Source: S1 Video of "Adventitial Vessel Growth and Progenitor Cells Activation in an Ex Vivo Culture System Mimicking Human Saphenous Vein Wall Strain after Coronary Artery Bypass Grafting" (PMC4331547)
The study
The authors mount segments of human saphenous vein, left over from coronary bypass surgery, in a culture system for 7 days. They apply either an arterial-like pulsatile pressure ("CABG" condition) or a constant low venous-like perfusion, and compare the tissue with unstimulated vein.

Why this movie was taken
It documents the CABG conditioning protocol itself. The vein is cannulated at both ends and held in a housing inside a 50-ml tube filled with culture medium. The caption covers the loading (lumen brought to 80 mmHg), pulsatile stimulation (80–120 mmHg) and unloading (to zero) phases; together these last 10 min in the protocol. Single colour camera view, with no fluorescent marker or stain described. The blue marks and numeral in view are not explained, and the paper does not say which visible edges are vein and which are chamber. Frame interval, playback speed, pulse rate and scale are not given; no clock is printed.

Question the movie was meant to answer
Does the mounted vein move or change shape during the pressure protocol, and if so how and when?

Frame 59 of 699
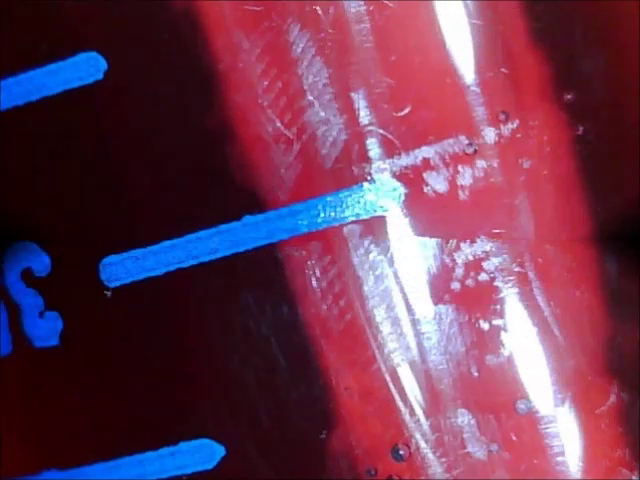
The system is a living segment of human saphenous vein, cannulated at both ends and bathed in culture medium, so that pressure in its lumen can be set from outside. Its wall has an endothelial lining, a media of smooth muscle cells among elastin and collagen, and a collagen-rich adventitia. In the leg, such a vein usually carries blood at low, nearly steady pressure. Veins are known to distend easily at low pressure as wavy collagen straightens, then stiffen steeply once those fibres bear load. Used as a coronary bypass graft, the vein meets arterial pressure and cyclic stretch, which its cells can sense and which are linked to graft remodelling and intimal thickening. The protocol imitates this by loading to 80 mmHg, pulsing between 80 and 120 mmHg, then unloading; the movie asks whether the vein widens, lengthens, bends or shifts.

A "Loading" card has just cleared, so this should be the vein near the start of that phase, although its pressure is not shown and need not be zero. A broad, nearly straight band runs obliquely between dark flanks. It probably includes the vein, but its edges could belong to the housing or be magnified by the curved tube, so I cannot read vessel diameter from them. The marks and numeral are probably tube graduations, useful as a fixed reference.

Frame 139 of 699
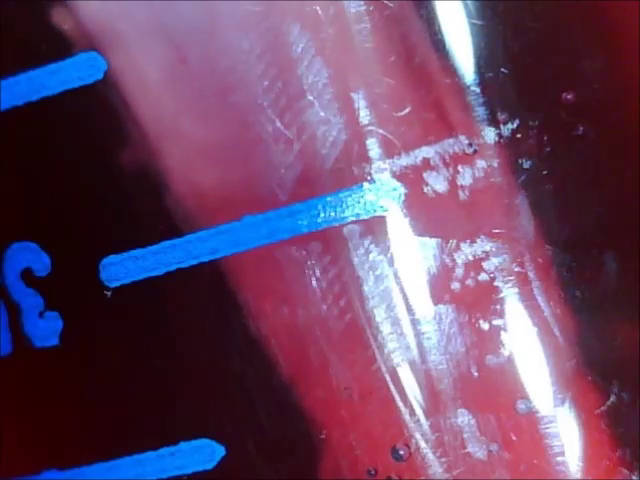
The vein is swinging sideways, probably because rising luminal pressure is lengthening it between its cannulated ends. Its upper stretch moves toward the numeral by about a third of the vein's width, while the lower end in view moves about a third as far, so the segment tilts by some 10 degrees rather than shifting as a whole. The edge facing the numeral stays almost straight, so we are probably seeing one limb of a bow whose crest lies out of view; the bow itself is an inference from both ends being held. Both edges travel the same way past the stationary marks, so the moving band is almost certainly the vein, which my first note left open. Measured across its own axis, the visible width falls by only a few per cent, so no widening shows, although changing magnification by the tube could hide some.

The shift starts slowly, speeds up, then slackens, without visible reversal. This fits loading better than pulsing, though pressure is not shown. Pressure pulls the wall lengthwise as well as around its circumference; in other vessels held at both ends, lumen pressure above a critical value makes the segment buckle sideways (PMC8414815). The displaced stretch also turns paler, and a lengthwise furrow near its far edge comes into view, probably because it nears the tube wall and less coloured medium covers it. Slippage at a cannula remains possible; active smooth-muscle contraction is a less likely explanation.

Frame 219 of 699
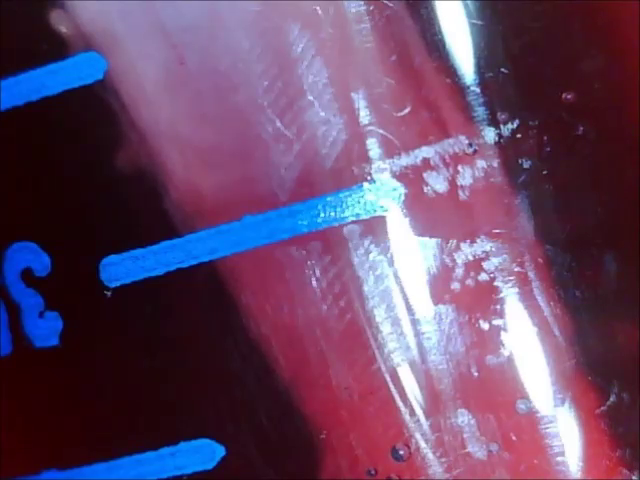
The vein is now nearly holding its displaced shape, with only a small, slow further swing in the same direction. Both edges creep toward the numeral together, by no more than about 3% of the vein's width, with most of the movement in the upper stretch and almost none near the lower end. This is a continuation of the earlier sideways swing rather than widening, since the edges do not move apart. The lengthwise furrow near the far edge of the upper stretch stays about as distinct as before, so pressure is not visibly smoothing the wall there.

The slowdown probably means that luminal pressure is rising more gently, or that the wall has stiffened as straightened collagen takes up load. The remaining creep would suit a viscoelastic wall, but pressure is not shown, so these cannot be separated. There is no back-and-forth motion that would mark the 80–120 mmHg pulses, which fits continued loading, though a pulse that moves this stretch very little is not excluded.

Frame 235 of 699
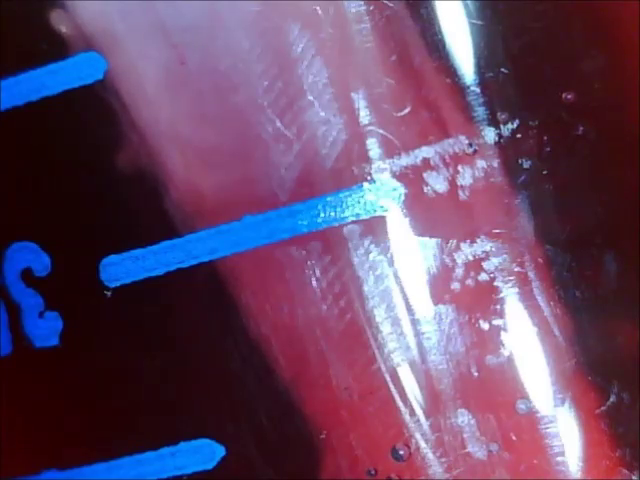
The vein is holding its displaced shape, with no movement beyond frame-to-frame flicker. Both edges keep their places against the marks. A faint tuft on the edge facing the numeral, probably loose adventitia or a tied side-branch stump, also stays put, so this stretch is neither sliding lengthwise nor visibly twisting.

The wall is probably near mechanical balance, with tension in its elastin and straightened collagen matching the luminal pressure. That fits a steady pressure, or one rising too slowly to move a stiffened wall visibly. The slow sideways creep seen earlier has stopped or become too small to see over so short an interval. No back-and-forth motion appears, so there is still no sign of pulsing here, although the interval could be shorter than one pulse. Stillness shows only that the shape is stable, not that the wall is unstressed or its smooth muscle inactive.

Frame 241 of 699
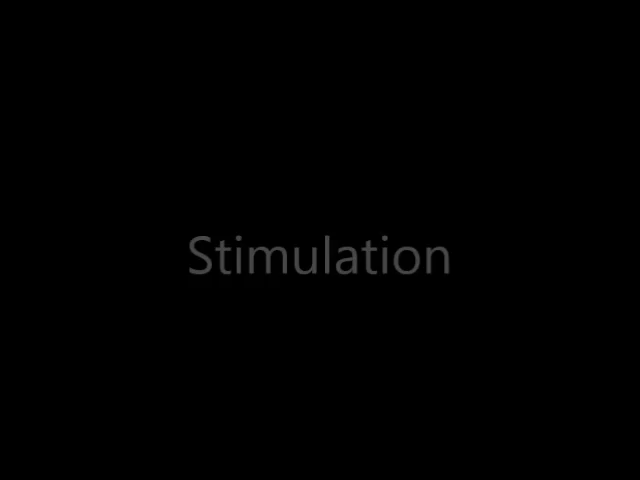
The vein is out of view, replaced by a title card reading "Stimulation", so nothing can be said about its behaviour over this interval. The card does settle the staging: the bowing, slowing and near-stillness seen so far almost certainly belong to loading, as the lumen was brought toward 80 mmHg. The missing back-and-forth motion therefore no longer needs pulses too small or too slow to see, since pulsing had probably not begun.

The bowed, nearly settled shape becomes the baseline for the 80–120 mmHg phase. If straightened collagen already carries much of the load, each pulse should stretch the wall only a little, though even slight lengthening could still sway a buckled segment noticeably. The break hides an unknown amount of time, so any difference in position when the vein reappears could reflect creep, a pressure change or a moved camera, and should first be checked against the tube marks.

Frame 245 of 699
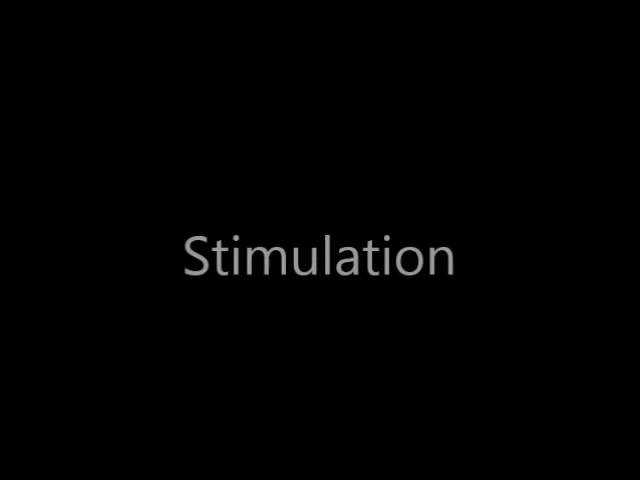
The vein is still hidden behind the "Stimulation" card, which only brightens, so this interval gives no evidence about its shape, wall tension or response to pulsing. The loading baseline stands: a bowed segment that had nearly stopped moving.

When the vein returns, the pattern of motion should help separate the possibilities. Repeated outward and return movement would suit a largely elastic wall following the 80–120 mmHg cycle. Drift that builds up from pulse to pulse would point instead to viscoelastic creep or slippage at a cannula. Edges moving apart would suggest widening, and edges moving together would suggest bending or sway. None of these has yet been seen.

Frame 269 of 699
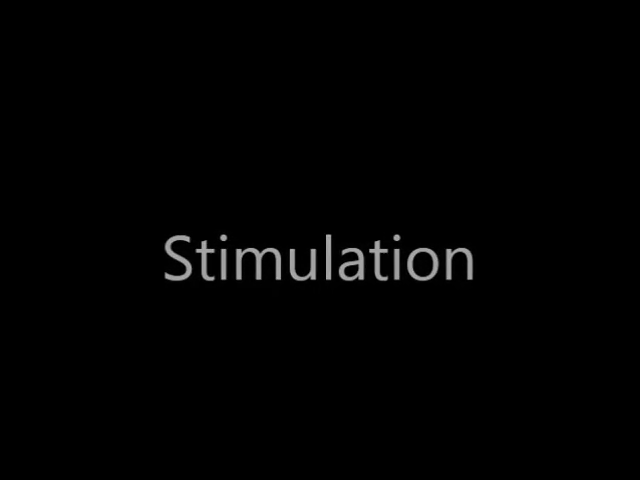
The vein remains hidden behind the "Stimulation" card, now beginning to fade, so its shape, movement and wall tension cannot be followed over this interval. The bowed, nearly still segment seen before the break remains the last evidence of its state.

The coming phase differs from loading in the kind of load as well as its size: a wall that was stretched once should now be stretched and released repeatedly. In other vascular preparations, endothelial and smooth muscle cells respond to such cyclic stretch through integrin adhesions and stretch-sensitive channels, but this camera view could show only the mechanical input, not that signalling. When the vein returns, it could be at any point between 80 and 120 mmHg, so its first position alone could not separate a lasting change from one moment in a pulse.

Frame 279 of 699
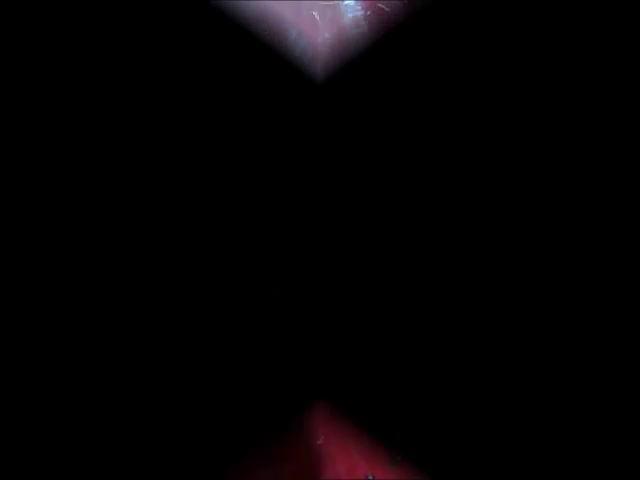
The vein is only starting to come back into view, as two small pieces near its upper and lower ends, so its response to pulsing still cannot be read. The wedge outlines belong to the video transition, not to the tissue.

The upper piece is pale, while the lower piece is deeper red, with a boundary that may be an edge of the vein. The fine bright strands over the upper piece are glare and scuffs on the tube rather than tissue. The contrast between the pieces would suit the shape left by loading, with the upper stretch near the tube wall and the lower stretch behind more coloured medium. However, the uneven reveal also alters brightness, so this is only a hint that the displacement persists.

The middle stretch, where the swing during loading could be followed on both edges, is still hidden, and no tube mark can be made out for comparison. Whether the wall has crept, recoiled or begun to pulse during the break therefore stays open.

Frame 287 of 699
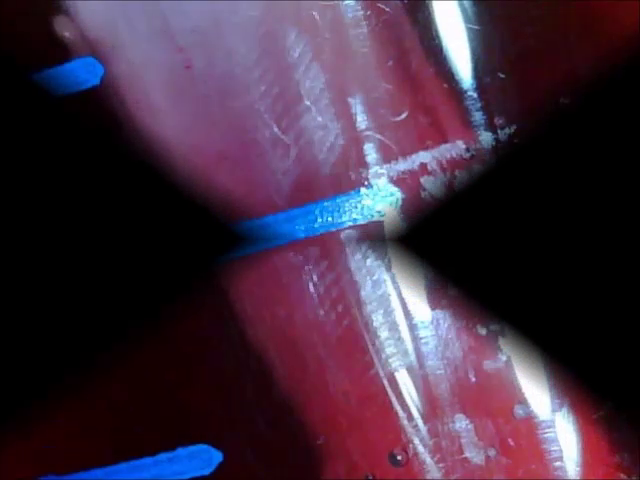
The vein returns still displaced, so the bow acquired during loading has persisted into the stimulation phase. Its pale upper stretch reaches the tip of the upper tube mark, then its edge slants back beneath the central mark into a deeper red lower stretch. This supports the earlier hint that the upper part lies near the tube wall while the lower part sits behind more medium. The wall is probably still held lengthened by luminal pressure, with no large recoil during the break, although the transition hides too much of the middle for a precise comparison.

The exposed edges and a tiny red spot on the upper wall, perhaps residual blood in a small adventitial vessel, hold their places against the marks. No pulse is visible yet, but so brief a view could miss one.

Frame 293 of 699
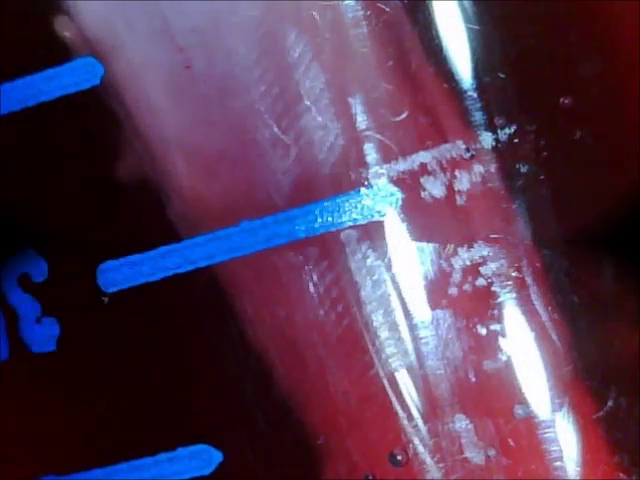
The vein shows no clear movement at the very start of the stimulation segment, and its middle stretch is exposed again. Both edges can now be followed along most of the segment. They keep the steep tilt reached during loading: the edge facing the numeral runs almost straight and there is no kink or local collapse, so pressure is probably still keeping the wall lengthened. The tiny red spot, with a fine red thread leading to it, is probably blood left in a vasa vasorum vessel of the adventitia. It and the parts of the edges visible throughout keep their places against the tube marks, so I see no sliding, twisting or widening.

A faint tuft again projects from the edge facing the numeral, probably the loose adventitia or side-branch stump noted before the break, which would argue against a large slip at a cannula. No pulse can be seen, either because this is a brief part of one cycle or because the cycling has not begun.

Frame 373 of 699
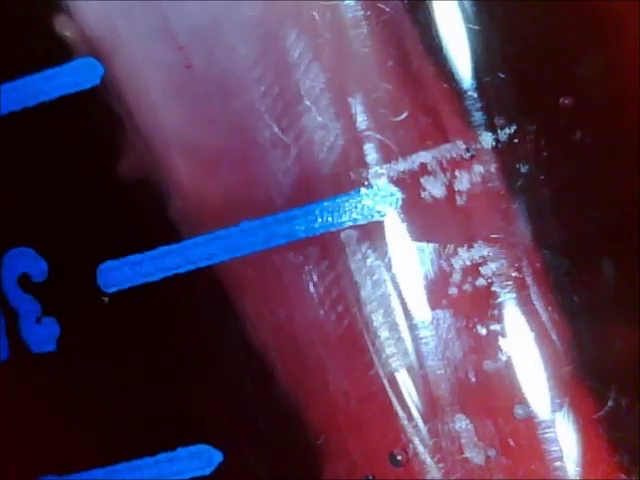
The vein is pulsing: it holds its displaced shape on average but sways slightly and rhythmically, as expected if luminal pressure is now cycling. About two and a half cycles pass, each lasting roughly 33 movie frames. Both edges and the probable vasa vasorum spot swing toward the numeral and back together, while the tube marks stay still, so the vein moves rather than the camera or tube. Each swing covers only about half a per cent of the vein's width, roughly 2% of the shift made by the upper stretch during loading, which makes it easy to miss by eye.

Edges moving together mean sideways sway rather than widening; any change in diameter is too small to separate from it. By analogy with loading, the swing toward the numeral is probably the high-pressure part of each cycle, although no pressure trace confirms this. The sway is so small probably because loading has straightened the collagen and put the wall on the steep part of its stiffness curve; a weak pulse at this stretch would look the same. Motion passed on through a cannula is also possible.

Little movement does not mean little load: at nearly constant radius and wall thickness, going from 80 to 120 mmHg raises circumferential wall stress by about half, which the smooth muscle and matrix would bear with very little change of shape.

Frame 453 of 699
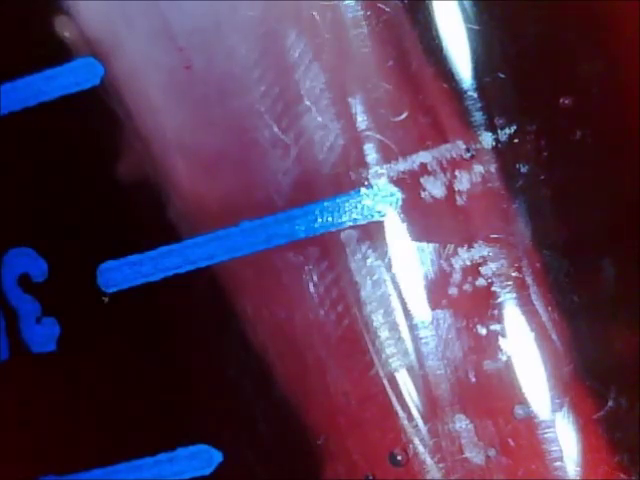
The vein keeps swaying with each cycle around the same displaced position, so the pulsing continues without visible fatigue or drift. About two and a half more cycles pass at the same spacing and with much the same size. Both edges again move together, and each swing returns to where it began, so there is no sign of progressive creep, slippage or recoil. Such repeatable return suits a largely elastic wall following its pressure.

The steady mean position also bears on smooth muscle. Veins handled at surgery can go into spasm, and some vessels constrict when pressure rises, but this segment shows no slow narrowing or straightening. Any active tone is therefore probably steady, or too weak to shift a wall whose load is carried largely by straightened collagen. Weak, balanced contraction cannot be excluded.

The regular sway makes it likely that pulses are reaching the lumen, but without a pressure trace its size cannot be turned into a stiffness. Unloading should test the wall more strongly: falling pressure should let the displaced segment swing back.

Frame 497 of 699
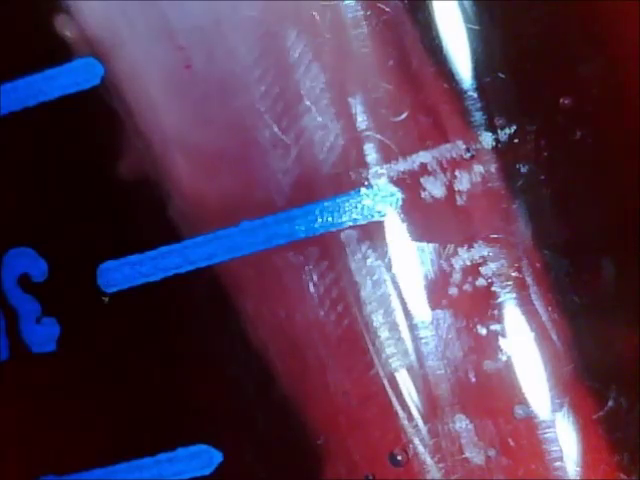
The vein is still pulsing about its displaced position, completing a little over one more cycle with the same small sideways swing. The two edges move together and return, while the tube marks stay still, and the mean position does not drift. The lengthwise furrow near the far edge of the upper stretch persists, so the wall is neither smoothed out nor refolded for good by the cycling.

The persistent displacement suggests that mean luminal pressure is being maintained: a substantial leak through a side branch or cannula would probably have let the segment shorten and swing back. The unchanged size of the sway suggests that neither the pulse nor the wall's stiffness is altering noticeably over this short record, although opposite changes could cancel. Small changes in smooth-muscle tone would be hard to see, because a wall stiffened by straightened collagen gives little length for a change in active force.

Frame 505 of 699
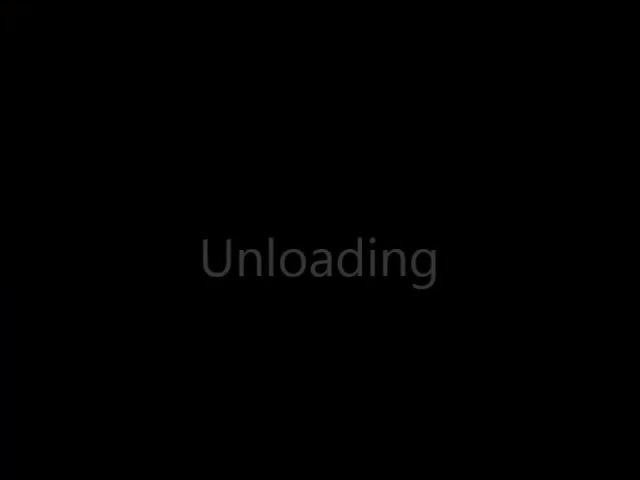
The vein is hidden behind an "Unloading" card, so its shape and wall tension cannot be followed here. The card closes the stimulation segment, in which the displaced vein swayed slightly through about six regular cycles without its mean position drifting. That pattern fits a stiff, largely elastic wall following the pressure, though weak pulses at this stretch could also keep the sway small.

The protocol next takes luminal pressure to zero. If straightened collagen has been limiting strain, the vein should move little at first, then shorten and swing back faster as pressure falls into the range where elastin carries most of the load. A full return would suit elastic recoil. A lasting displacement could mean slow viscoelastic recovery, slippage at a cannula or incomplete unloading. The break hides an unknown time, so some recoil may be missed.

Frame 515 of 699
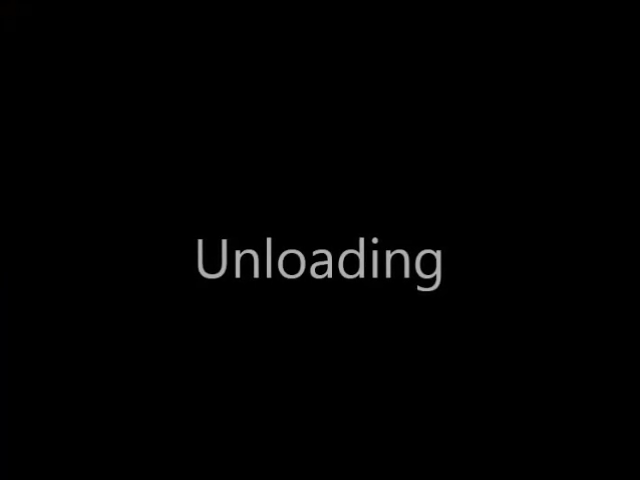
The vein is still hidden behind the "Unloading" card, which only brightens, so this interval shows nothing about its recoil or wall tension. The displaced segment, swaying slightly with each cycle at the end of stimulation, remains the baseline.

At zero pressure, a vein has little to hold its lumen open. Its thin wall may therefore flatten or wrinkle as well as shorten, and the lengthwise furrow seen under load could deepen, or could disappear from view if that stretch draws back behind more medium. The two edges drawing closer would suggest narrowing, although a flattened vein can look wide or narrow depending on which face is toward the camera. Both edges swinging back together would suggest that the segment is shortening.

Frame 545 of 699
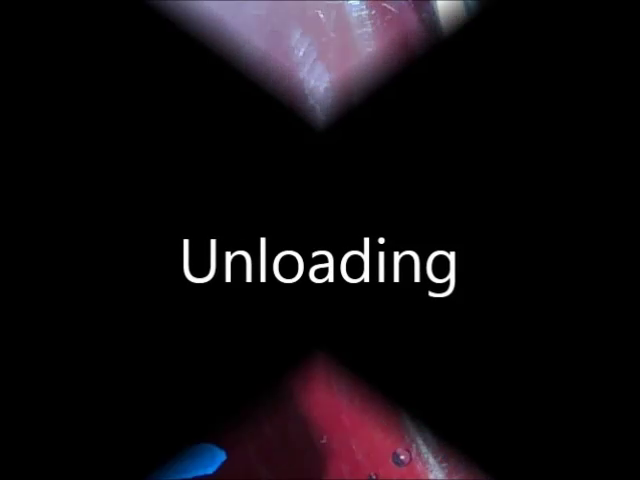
The vein is only beginning to reappear after the "Unloading" card, as small pieces near its upper and lower ends, so its recoil cannot yet be judged. The upper piece is still pale and the lower one deep red against a darker flank. This is the same contrast that accompanied the bow during stimulation, and it would fit an upper stretch still lying near the tube wall, with enough luminal pressure left to keep the segment lengthened. That is only a hint, because glare and the partial reveal also affect brightness.

The lower piece includes a tube mark and what is probably an edge of the vein, but this stretch barely moved during loading and should be a poor gauge of unloading. The middle stretch, where shortening or narrowing should show best, remains hidden. Whether pressure has started to fall, or some recoil took place during the break, therefore stays open.

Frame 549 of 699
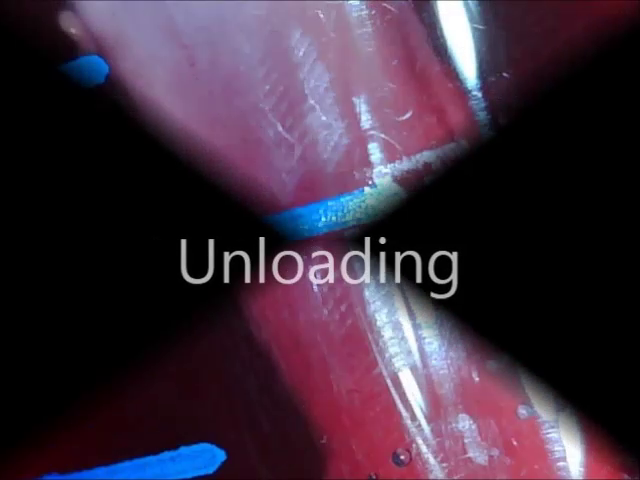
The vein enters the unloading segment still bowed, so little or no large recoil took place behind the card. Its pale upper stretch again reaches the tip of the upper tube mark, and its edge re-emerges below the central mark to slant into the deeper red lower stretch, much as during stimulation. This strengthens the last note's hint that the segment is still lengthened. The probable vasa vasorum spot is back on the upper wall, and the parts exposed so far stay in place as more of the vein is uncovered, so recoil is not visibly under way.

Pressure has probably not yet fallen far. An early fall could also produce little movement while straightened collagen still carries load, and slow viscoelastic recovery could delay the response. Much of the middle edge facing the numeral remains hidden, so a small shortening or narrowing cannot be excluded. This nearly loaded shape is the starting point for judging recoil.

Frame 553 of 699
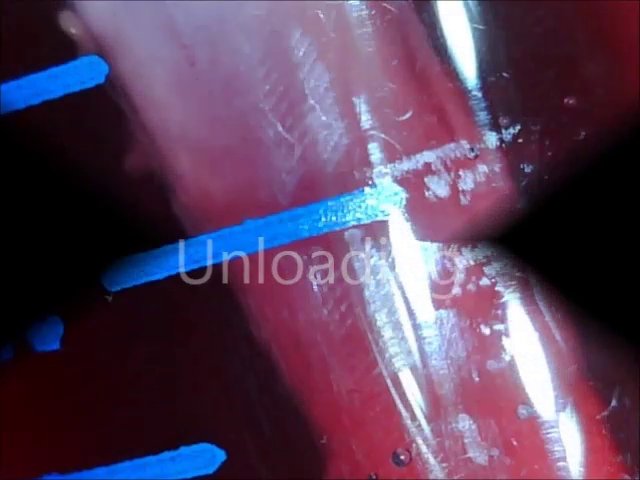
The vein is still holding its loaded shape at the start of unloading, and most of its middle stretch is now exposed. The edge facing the numeral runs almost straight, at the steep tilt reached under load, from the upper mark, under the central mark and into the lower stretch. The far edge lies well apart from it where it can be seen, so the segment has not obviously flattened or narrowed. The adventitial tuft is back beside the upper wall, which argues against a large slip at a cannula during the break.

Parts visible throughout stay in place, so recoil is not visibly under way. Too few frames pass to tell whether the small pulsing sway of the stimulation phase has stopped. Enough luminal pressure probably remains to keep the wall lengthened. In other vessels, the wall gives back less force during unloading than it took to stretch it, so shape can lag a fall in pressure; a modest early drop could therefore go unseen.

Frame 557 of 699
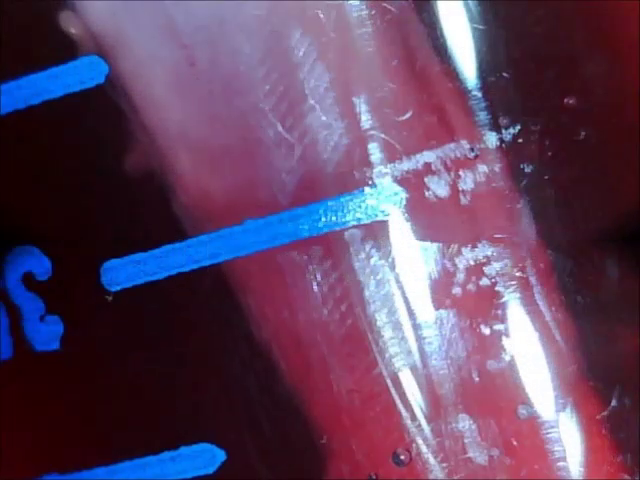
The vein is still holding its bowed, pressurised shape, and it is now uncovered along nearly its whole visible length. The last stretch of far edge to appear, level with the central mark, is smooth and continuous, with no local buckle or collapse. The edge facing the numeral, the adventitial tuft and the probable vasa vasorum spot keep their places against the tube marks, so neither shortening nor narrowing has visibly begun.

Enough luminal pressure probably remains to keep the lumen open and the segment lengthened. The pressure drop may not have started, or an early drop may be met by stiff, straightened collagen that gives back little length. So brief an interval cannot separate these. With both edges now in view, the coming recoil can be read more directly: edges swinging back together would mean the bend is relaxing, whereas edges converging would suggest narrowing, although rotation of a flattening vein could look similar.

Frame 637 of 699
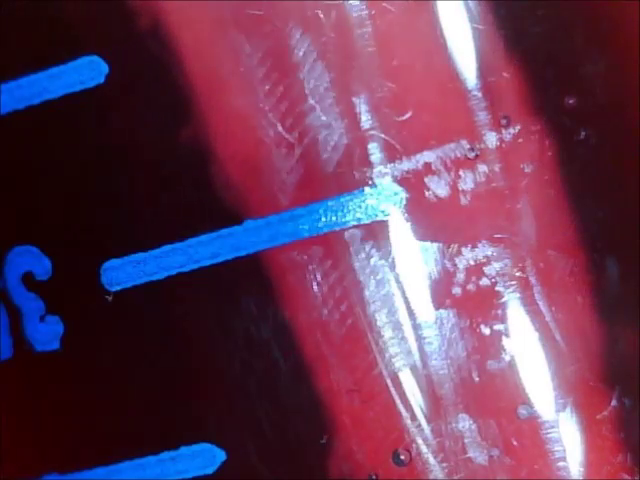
The vein is now recoiling, slowly at first and then faster, probably because luminal pressure is falling and the wall is shortening. Its upper stretch swings away from the numeral while the lower end in view moves about a third as far, reversing the loading motion. The adventitial tuft travels almost straight across the segment with its edge, so a sideways return explains this better than slippage at a cannula. The pale upper wall turns deep red and its lengthwise furrow fades from view as it draws back, supporting the idea that more medium now covers it.

The slow start fits stiff collagen giving back little length until elastin dominates, though the pressure may simply have dropped faster later. Such recoil suggests that much of the lengthening was elastic rather than permanent. The two edges travel together as the segment becomes less tilted, and the width measured across its own axis rises by a few per cent rather than falling. This is not the narrowing expected of a deflating tube; a change in tube magnification probably outweighs any change in diameter. The vein has not visibly collapsed.

